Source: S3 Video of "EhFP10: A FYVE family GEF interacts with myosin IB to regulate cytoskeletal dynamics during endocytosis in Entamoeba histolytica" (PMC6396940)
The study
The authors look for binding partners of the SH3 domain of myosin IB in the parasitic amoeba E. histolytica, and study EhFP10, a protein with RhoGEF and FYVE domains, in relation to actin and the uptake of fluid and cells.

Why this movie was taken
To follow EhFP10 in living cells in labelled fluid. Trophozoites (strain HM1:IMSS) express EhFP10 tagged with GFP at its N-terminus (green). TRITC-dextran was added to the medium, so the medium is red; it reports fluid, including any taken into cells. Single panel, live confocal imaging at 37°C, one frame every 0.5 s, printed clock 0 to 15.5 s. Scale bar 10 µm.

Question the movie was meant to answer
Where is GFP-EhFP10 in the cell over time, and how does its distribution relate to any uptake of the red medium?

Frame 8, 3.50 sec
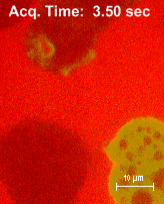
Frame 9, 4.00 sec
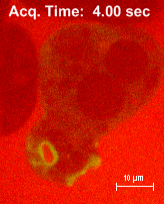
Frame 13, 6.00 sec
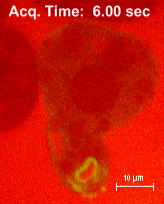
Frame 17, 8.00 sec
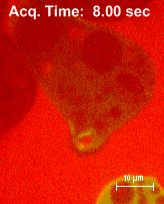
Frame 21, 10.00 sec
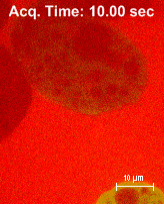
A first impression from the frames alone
EhFP10 is lost first on the side where the cup closed and last on the old cup base, so release does not follow the age of the coat. Seen: the first ring is bare toward the cortex by frame 11, keeps an arc toward the cell interior in frame 12 and is bare in frame 13. The second ring is thicker on its inner side from closure and keeps that arc to frames 17-18. The inner arc of the second ring comes from the bed of the cup, which carried EhFP10 from about 2 s, whereas the lips met only at 5.5-6 s. A simple residence timer should clear the bed first, but the opposite happens. Inference: release may start at the closure scar and spread inward, for example as a lipid-modifying enzyme or GTPase-inactivating activity enters there. Alternatively, the base may hold more coat, so equal loss leaves it visible longest. The second ring was already uneven at closure, and motion between channels may exaggerate its asymmetry.

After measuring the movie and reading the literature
Swallowed droplets can lose their coat unevenly
In 3 of 4 fluid droplets measured after an amoeba swallowed them, the EhFP10 coat faded sooner on one side than the other, but the side differed between droplets, so the movies do not show that loss starts where the cup closed.

When an Entamoeba trophozoite drinks, EhFP10 paints the cup, rings the new droplet and then leaves. The first reader saw it leave the cortical side first and the old cup bed last, and suggested that release starts at the closure scar. The tests that would settle a cause (3D imaging, lipid and actin probes, unclipped data) cannot be run here. Those that could be run show uneven fading in 3 of 4 vesicles and do not support the scar rule.

In ring 1 the interior arc outlasts the cortical side by about half a second: 104/86, 106/38, 85/32, 34/33 above lumen at frames 10-13, while the red droplet keeps its contrast. But green is clipped on the base side, the imbalance was partly there at frame 7, and the mouth is never seen. Ring 2, whose mouth is seen, goes against the claim: base and lip keep similar fractions from frame 14 to 18, then the vesicle leaves the section.

The paper's S1 movie, at 0.1 s, is the better test. Its second closure is unclipped. Floor and roof start equal (71/68 at frame 40) and separate to 45/9 at frame 46. A thicker base with equal loss cannot give this. Nor does simple tilt: the roof's integrated signal relative to the floor falls from 1.16 to 0.11 without the wall broadening, although a clean exit from the section is not excluded. The fastest sector is not the one nearest the mouth. In the upper lobe of the first S1 closure the order reverses: base wall 134 to 64, lip-side wall 115 to 104. The lower half of that same vesicle points the other way, but its walls merge as it collapses, so its orientation is mixed.

Counting events with a visible mouth, the lip side clears first in 1 of 3. My reading, at about 55%, is that the coat can be shed unevenly with no fixed orientation. What is seen is unequal fading; that it is release, and why, is inferred. The claim covers four vesicles from two movies.

The authors say that EhFP10 surrounds new pinosomes and 'disappeared after a while'. Figs 5A and 4A display the partial arcs and the plots use whole-box intensity; Fig 6E and S4 Fig are fixed cells. The nearest known case is Phafin2, for which asymmetric release from new macropinosomes has been proposed in mammalian cells; Dictyostelium cups carry most PIP3 at the base. This is a small-sample new case of a known kind.

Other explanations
1. Folding, tilt or a wall leaving the optical section: about 25%. For: single plane; S1 has no fluid label; S1 cup 1 collapses; S1 cup 2 shifts at f47-48. Against: ring 1 lumen contrast is steady; the S1 cup 2 roof loses integrated signal without broadening. A roof moving cleanly out of the section is not excluded.

2. The base merely holds more coat, with equal fractional loss: about 15% as a general account. For: ring 2 fits; ring 1 cannot exclude it because of clipping; Dictyostelium PIP3 is highest at the cup base. Against: S1 cup 2 starts equal and diverges.

3. First reader's reading, release from the closure scar inward: about 5%. For: roof first in S1 cup 2; the lower half of S1 cup 1 may agree. Against: ring 1 scar unseen, ring 2 converges, upper lobe of S1 cup 1 reversed, fastest sector of S1 cup 2 not at the mouth.

4. Residence timer, oldest membrane first: not a general rule. The upper lobe of S1 cup 1 fits; S1 cup 2 does not.

5. Bleaching or delay between channels: very unlikely. Bleaching would dim both walls alike; S1 shows the effect in one channel.

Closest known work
Nearest: PMC8590015, opened at passages. Phafin2, a mammalian PH-FYVE actin-binding protein, sits transiently on nascent macropinosomes; the discussion proposes 'asymmetric recruitment and release' giving a gradient, with gaps in the actin coat. Same: PH/FYVE, actin-linked, transient, uneven. Differs: mammalian, recruited around closure rather than from the start of the cup, no base-versus-closure-side comparison in the passages read. Left as new: side-by-side fading of EhFP10 in E. histolytica with differing orientation, in a handful of vesicles.

PMC7614961, opened at passages: Dictyostelium macropinosomes lose PIP3 and F-actin soon after release; PIP3 in cups is highest at the base. No order of loss around the vesicle in the passages read.

PMC8355319, opened at passages: PI3K-product probe is strongest at the ruffle base around the nascent macropinosome after sealing. Not sectors of one vesicle.

PMC10806400, opened at passages: IqgC leaves after closure, after active Ras and before PI3P. Order in time, not space.

PMC11560011, opened at passages: E. histolytica F-actin envelope leaves at about a minute, RacM arrives later. No side-by-side analysis seen.

PMC9173640, opened at passages: EhRho5 on E. histolytica cups and macropinosomes. No spatial loss described.

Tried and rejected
- Fixed-seed segmentation of ring 2 at f17 failed (347 px mask off the vesicle); replaced by hand-set centres and axis profiles.
- Equal-loss test on the main movie: inconclusive because the base is clipped.
- Automatic wall split for S1 cup 1: the split jumps between walls from f24 and is not used; the printed profiles of a check are used instead. The lower half of that vesicle stays unresolved.
- Third cup of the main movie (f28-32) blurs at f31; the upper-left ring (f26-30) fades diffusely; neither scored.
- S2 phagocytosis: signal stays on cup and stalk, no closed ring.
- Seven literature searches found no sectoral loss of EhFP10.
- Could not be run: 3D imaging, lipid or actin probes, unclipped original data.

